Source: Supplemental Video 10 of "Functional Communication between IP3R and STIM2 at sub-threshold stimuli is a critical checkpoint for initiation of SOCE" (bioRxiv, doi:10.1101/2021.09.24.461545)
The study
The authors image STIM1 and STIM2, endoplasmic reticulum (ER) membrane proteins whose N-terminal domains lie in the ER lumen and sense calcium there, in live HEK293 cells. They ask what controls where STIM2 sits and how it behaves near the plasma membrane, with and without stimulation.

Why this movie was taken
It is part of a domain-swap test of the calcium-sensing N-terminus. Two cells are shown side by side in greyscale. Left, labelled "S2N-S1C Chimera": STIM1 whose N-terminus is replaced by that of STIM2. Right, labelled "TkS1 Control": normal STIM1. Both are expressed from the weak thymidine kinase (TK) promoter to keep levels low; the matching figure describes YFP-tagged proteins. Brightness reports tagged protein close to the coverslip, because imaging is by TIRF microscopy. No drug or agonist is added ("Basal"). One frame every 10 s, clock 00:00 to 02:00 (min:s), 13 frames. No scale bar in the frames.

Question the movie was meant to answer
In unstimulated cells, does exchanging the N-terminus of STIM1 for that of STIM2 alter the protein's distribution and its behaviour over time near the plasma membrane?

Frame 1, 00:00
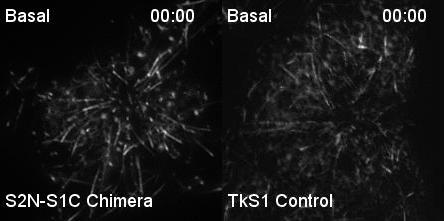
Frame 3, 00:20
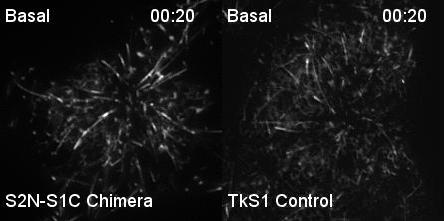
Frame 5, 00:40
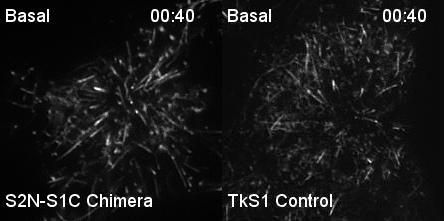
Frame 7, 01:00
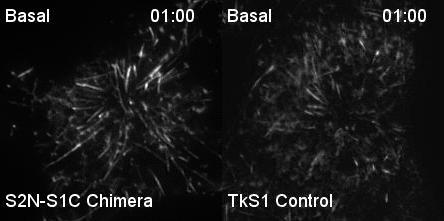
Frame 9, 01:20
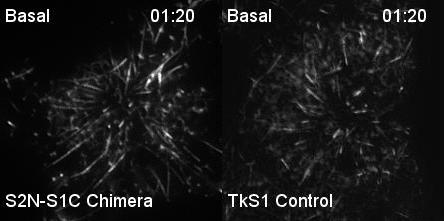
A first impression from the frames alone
Fixed round chimera spots persist for 2 min while ER filaments sprout from or join them. Seen: two round spots hold position for the whole movie and a third from about 00:40, while filaments around them change. The spot above the dim centre bears an outward filament from 01:00 and a sideways one by 01:30. Known: junctional STIM clusters stay in place, while EB1-bound STIM1 moves. Inference: one protein may occupy both states at the same site, with anchored sites acting as nodes where tubules attach or start. The STIM2 N-terminus could be producing a small resting junctional pool that does not exclude microtubule tracking. Anchored ER branch points remain an alternative.

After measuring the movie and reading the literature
Stationary chimera spots that filaments sometimes reach
In one cell, a few bright spots of a STIM1 protein carrying STIM2's calcium-sensing end stay put for up to two minutes, as the authors already report for two such spots, and filaments come to touch two of the four examined; the normal STIM1 cell beside it also has long-lived sites that filaments reach.

What cannot be tested comes first: nothing here marks junctions, ER lumen or microtubules, frames are 10 s apart, and there is one cell per construct. The pooled test of the node idea came out against it.

The description is right. In one of one chimera cell, spots A and B are present in 13 of 13 frames, within 1.6 and 2.2 px of their start against drift of about 1 px; C is round and stationary from 00:40. Filaments reach A from 01:00, in three directions in turn, and C from 01:10; B and a fourth spot, D, never have one. So 2 of 4 spots are involved. The rightward filament at A is separate at frame 9 and touches at frame 10, which suggests joining more than sprouting.

The persistence is the authors' result. They write that S2N-S1C shows "some pre-clusters with a few that were relatively immobile", with the majority tracking. Figure 7C is this cell; its arrowheads mark A and D, and B is white too. Figures 2 and S2 use the same overlay test for STIM2.

Is a stationary spot a preferred place for filaments? Pooled, no: 8 of 52 spot-frames have a strong spoke, against 46% of other puncta and 33% of random points, although the puncta figure includes points on filaments. End-on contact does not help, being as common elsewhere. For A alone the answer is less clear. It goes from 0 of 6 early frames to 6 of 7 late ones; the lobe also gains contacts, yet none of 254 nearby positions follows A's course. The positions overlap and A was chosen after the fact, so this is a lead, not a result.

Nor does this movie tie the behaviour to the STIM2 N-terminus. Long-lived sites number 12.6 per 100 in the chimera and 12.4 in STIM1, or 12.1 at matched sharpness, whereas TkS2 gives 47.6. Some STIM1 sites gain filaments as well, e.g. (270,148) in frames 11-13. Many STIM1 sites look like faint mesh crossings, so this does not overturn the authors' "no detectable clusters".

My reading, about 60%: a few immobile clusters, as published, which filaments in a crowded lobe happen to reach. Nodes about 20%; untethered ER patches or branch points about 15%. Nearest opened work is the source preprint; papers on STIM1 tip attachment, resting STIM1 along microtubules and the active STIM2 lumenal domain explain parts. What is left as new is contact at 2 of 4 spots in one cell.

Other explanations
1. True nodes: tubules attach to or start from anchored clusters. For: A's unusual sequence (0 of 254 positions match), three directions in turn, and C. Against: B and D never, no pooled enrichment, growth direction unresolved. About 20%.
2. ER branch points or ER patches with no plasma-membrane tether. For: arms meet at A late. Against: A has no visible arms for 6 frames and B for 13, but arms could lie outside the TIRF depth. About 15%. Not excluded without a junction and an ER marker.
3. Behaviour specific to the STIM2 N-terminus (a separate question from 1-2): not shown here. Chimera and STIM1 cells give equal numbers of long-lived sites, 12.6 and 12.4 of the top 100 (3.4/2.8 of 50; 20.1/22.9 of 150), and 12.1 when the chimera is blurred to the same sharpness (56.0 vs 56.7). STIM1 sites also meet filaments: of 4 scored, all reach the cut in at least one frame, e.g. (270,148) in frames 11-13, though (370,70) only in frames 1-2 and (396,37) barely, in one. Many STIM1 sites are faint mesh crossings by eye, so the detector does not disprove the authors' statement that STIM1 has no clusters. N = 1 cell each.
4. Artefact: drift, repeated frames rejected; shifted-position null 0 sites.

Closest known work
Nearest: the source preprint 10.1101/2021.09.24.461545 (opened): same cell, same immobile spots, same tracking majority. Left over: filaments reaching 2 of 4 spots. The 2022 PNAS version was not opened (seen only as a citation in PMC11506743).
All below opened by keyword only:
PMC11506743: review, STIM2 EF-hand sensing leads to immobilised clusters at rest; no filament contacts in passages read.
PMC6267984: STIM1/STIM2 chimeras; those with STIM2 EF-SAM give high constitutive Ca2+ entry; no mobility data in passages read.
PMC5069484: YFP-STIM1 microtubule-associated at rest, immobile clusters after depletion; the two states are separated by stimulus.
PMC7090928: STIM1/EB tip attachment extends ER tubules; a mechanism for filaments, not for anchored nodes.
PMC6658532: ER-PM junctions and septins; notes microtubules reshape ER; no such spots.

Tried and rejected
Against the node idea: no pooled enrichment (8/52), end-on geometry not discriminating. Against my chance reading: none of 254 nearby positions repeats A's time course. Against STIM2-N specificity: equal long-lived site counts at three list lengths and at matched sharpness; an earlier blur overshot the control's sharpness (40 vs 57) and is replaced by the matched one. By roundness, 5 chimera and 7 STIM1 sites. Against the authors or my detector: 11 long-lived S1N-S2C sites where they report no immobile clusters, in a noisy panel; not resolved. C could not be scored in the end-on test because the clock text is close. The spoke cut is in raw grey levels, not corrected for the STIM1 cell being dimmer in its structures.

